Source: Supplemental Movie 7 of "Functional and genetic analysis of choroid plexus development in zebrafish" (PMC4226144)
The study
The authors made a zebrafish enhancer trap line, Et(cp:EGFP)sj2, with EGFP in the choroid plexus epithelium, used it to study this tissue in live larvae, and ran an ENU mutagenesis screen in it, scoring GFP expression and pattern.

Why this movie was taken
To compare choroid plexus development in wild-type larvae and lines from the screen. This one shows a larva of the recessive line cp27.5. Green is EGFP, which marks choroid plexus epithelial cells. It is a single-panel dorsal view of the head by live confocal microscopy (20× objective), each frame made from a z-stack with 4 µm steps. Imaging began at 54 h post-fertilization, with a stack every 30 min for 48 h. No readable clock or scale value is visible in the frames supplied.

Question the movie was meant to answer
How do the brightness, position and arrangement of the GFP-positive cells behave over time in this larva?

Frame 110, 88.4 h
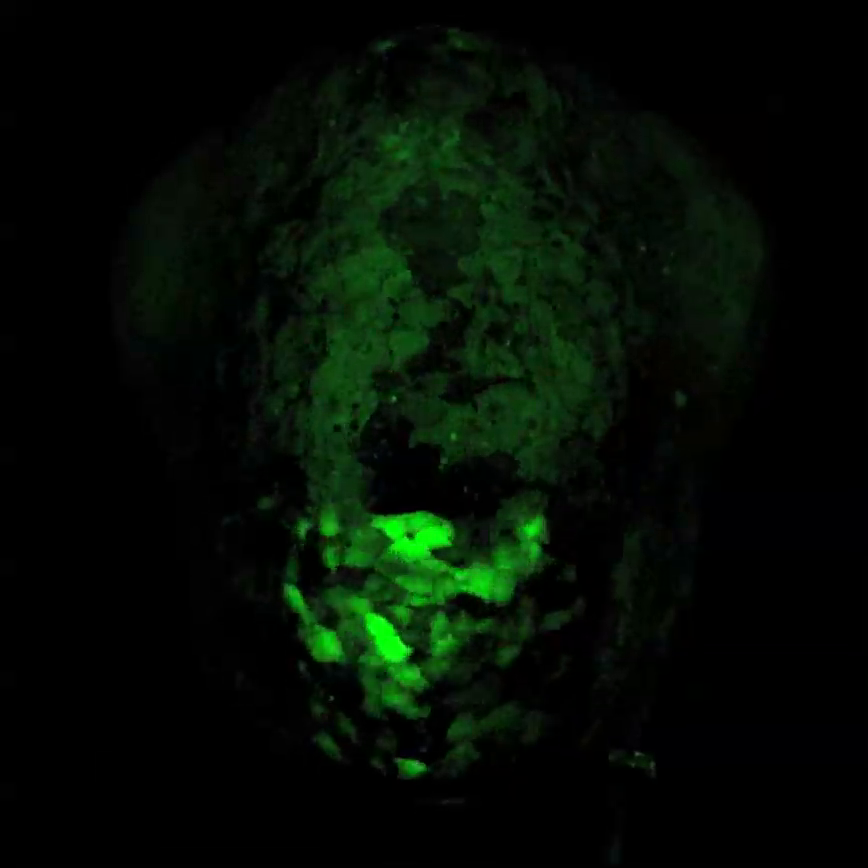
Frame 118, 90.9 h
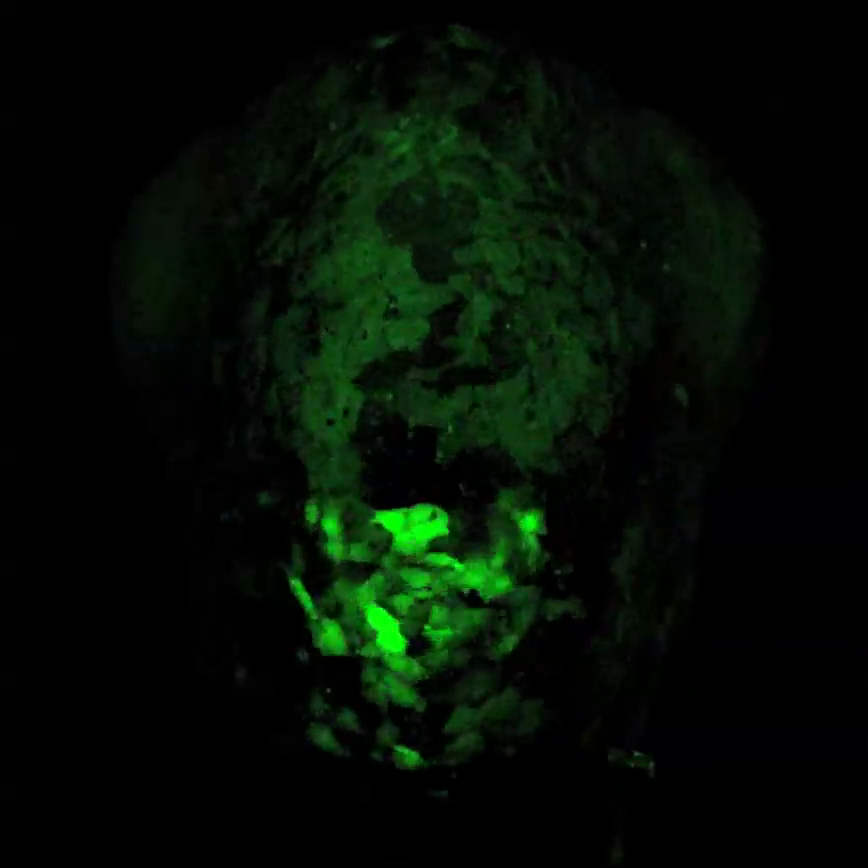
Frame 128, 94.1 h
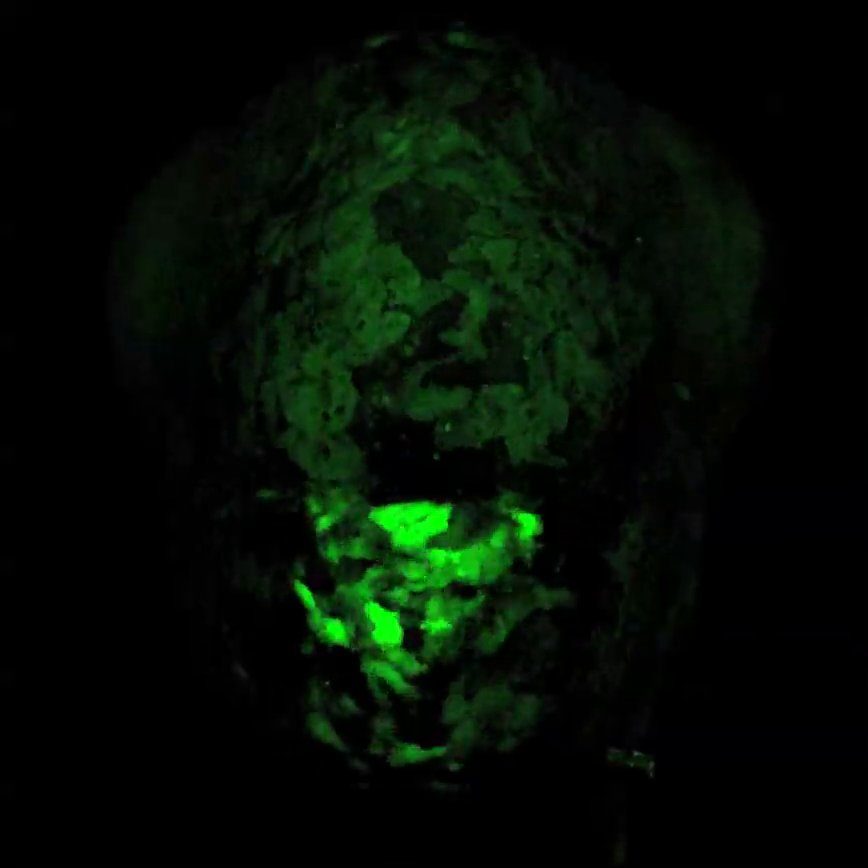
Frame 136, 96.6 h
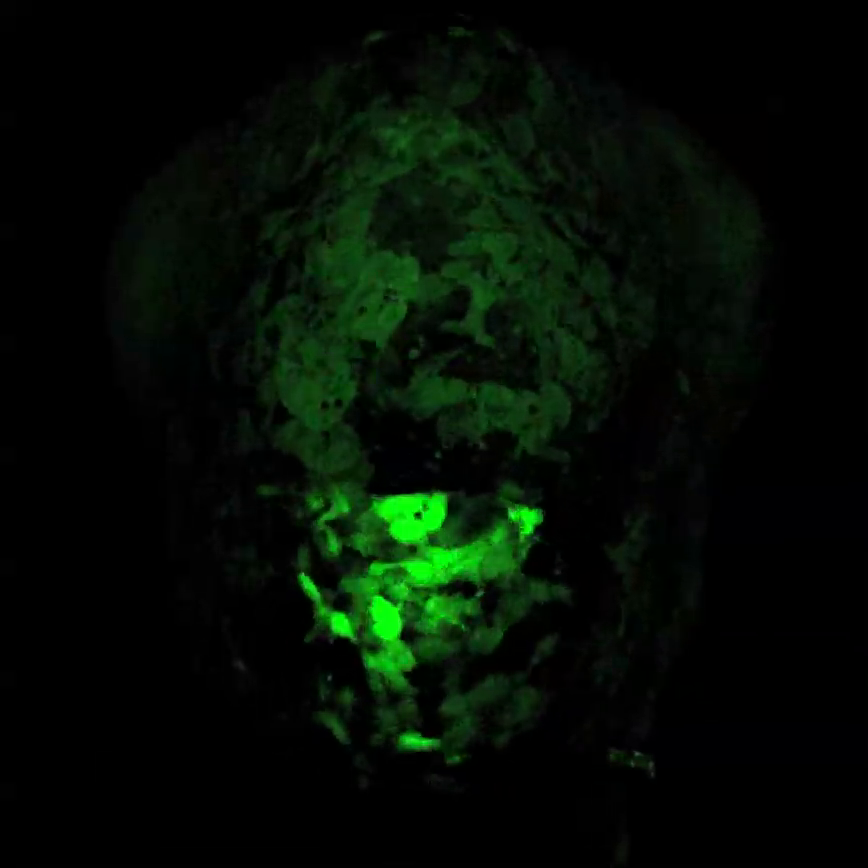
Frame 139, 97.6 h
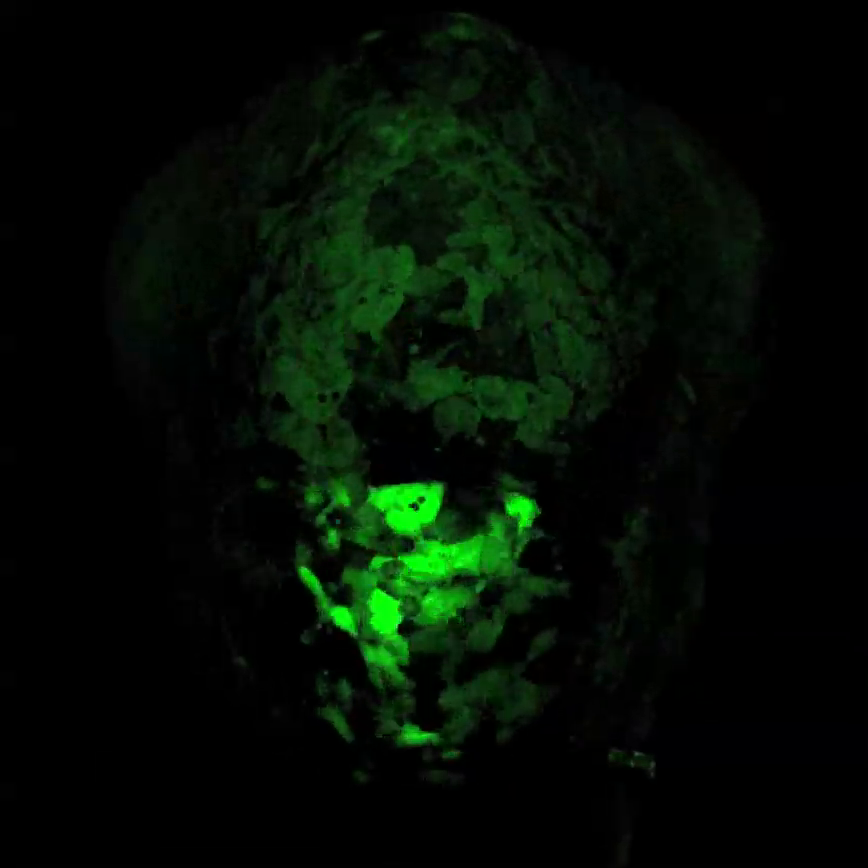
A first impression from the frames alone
Convergence starts very late, after more than ten hours of constant width. Seen and recorded in the notes: flank separation is nearly constant from about 77 to 88 h, then falls by about 15% by 102 h without narrowing of the head. Established: in normal larvae, scattered roof cells gather to the midline. Inference: the gathering machinery may be delayed or slow in this larva rather than absent. A roof becoming more curved would give the same projected narrowing without migration.

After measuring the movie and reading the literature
Brain-roof patch narrows, pauses, then narrows again
In one mutant fish larva the patch of glowing brain-roof cells becomes about a tenth narrower after 85 hours, but it had already narrowed by a similar amount before a ten-hour pause, so this is not a late start, and flat images cannot show whether the cells really moved together.

The choroid plexus of the hindbrain forms when epithelial cells scattered over the roof of the fourth ventricle gather at the midline. The reader proposed that in a cp27.5 larva this begins only at about 88 h.

The decisive test, distance along the roof surface, cannot be run: the stacks were collapsed, there is one larva, and no siblings are shown. What follows is projected distance only.

A plateau and a late fall exist. Among 12 left-right pairs drawn from seven tracked cells, all 12 narrowed by 9.5-17.6% between about 85 and 101 h, after 9 of 12 had held or widened from 76 to 85 h. The eyes did not approach each other. But all 12 pairs had already narrowed by 8-15% between 61 and 76 h. A fit to one flank pair turns at 75 and 85 h, with slopes of -2.7, +1.3 and -2.2 px/h. The plateau interrupts narrowing; it does not precede it.

Several measurements qualify this. Brightness edges show the early narrowing poorly and the late one at only 6-9%, the posterior band widens late, and the posterior pair barely pauses. Relative to the bright central cluster, only left cells approach late (3 of 3, against 0 of 3 right cells), although all six approach a posterior midline cell. A roll of the head could give such asymmetry. Early tracks are the least secure.

I had suspected that forward movement of the roof caused the pause. The test went against this: the relation is not significant (p = 0.18-0.92), and narrowing is fast at 95-102 h while the roof moves forward nearly as quickly. The cause of the pause is unknown. Posture is still a hazard: in wild-type Movie 2 a compact plexus lost over a third of its apparent width in 2.5 h, across jumps.

Late narrowing is not peculiar to this mutant. It is clear in 2 of 5 other movies, wild-type Movie 1 and cp9.6; two are indistinguishable from zero and cp151.2 does not narrow. The pause is clear in none.

The paper shows cp27.5 as dispersed and expanded at 4 dpf with a bent head (Figures 7 and 8) and gives no time course. The nearest work, PMC2525818, describes normal coalescence from 48 to 144 hpf, so narrowing at 85-102 h is ordinary in timing.

I infer slow, incomplete coalescence that resumes after an unexplained interruption (55%). Pure projection is the main rival (28%); a true arrest (10%) and the delayed start (7%) are less likely.

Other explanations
1. Projection only: roll, curvature or inflation of the roof changes the projected distances. About 28%. For: left-only approach to C late (3 of 3 left, 0 of 3 right), as a roll could give; in wild-type Movie 2 the width of an already compact plexus falls from 180 to 114 px in 2.5 h across large frame-to-frame displacements, then partly recovers to 131, so posture can give a bigger change; during 60-75 h L1-R1 width rate goes with midline-length rate (r = 0.82), so the early narrowing may also be partly tilt or scale. Against: that relation is absent at 85-102 h (r = -0.08); 6 of 6 cells approach P; the change in main is gradual; eyes and head do not narrow. Roll and depth cannot be measured.
2. True arrest and restart of convergence at 75-85 h. About 10%. For: strong two-breakpoint fit; roof forward movement does not account for it. Against: only a weak pause in L2-R3, n = 1, no z.
3. Delayed start of convergence (the reader's). About 7%. Against: 12 of 12 pairs narrowed before the plateau.
4. Brightness or saturation shifting edges. Rejected for the landmark distances; it does affect edge widths.

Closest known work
Nearest: PMC2525818 (opened, passages), Gateways line: third phase 48-144 hpf, the tela choroidea slowly coalesces at the midline and tightens from 72 to 144 hpf. Same: narrowing at 85-102 h is within the normal window. Differs: no cp27.5, no pause in the passages read. PMC2528000 (opened, passages): Et(Mn16) cells progressively coalesce at 3 and 4 dpf, tight by 5 dpf; Notch inhibition enlarges the plexus laterally. Differs: other line and treatment, no pause. PMC4226144 (source, opened, passages). PMC5770639 (opened, passages): expression domains only. PMC6395062 (not opened; search abstract): origin of the squamous roof. Left as new: only the timing of narrowing in one cp27.5 larva, in projection.

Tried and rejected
My earlier explanation that forward roof movement produces the pause: tested and not supported. My earlier count of 3 of 5 movies with late narrowing: reduced to 2 of 5 once errors were computed. Fixed-window width cut off the roof as it moved forward; replaced by a roof-following window. First optical-flow run gave no output; rerun with a faster method. A check failed on syntax; rerun as a check. Edge widths in the first 10 h rise as dim cells cross threshold. Flow strain in Movie 6 and at 85-88 h in Movie 2 is unreliable because of jumps. Weak tracks drift, especially before 65 h and for R3 and R4, which limits the early figures. Video5 could not be opened.

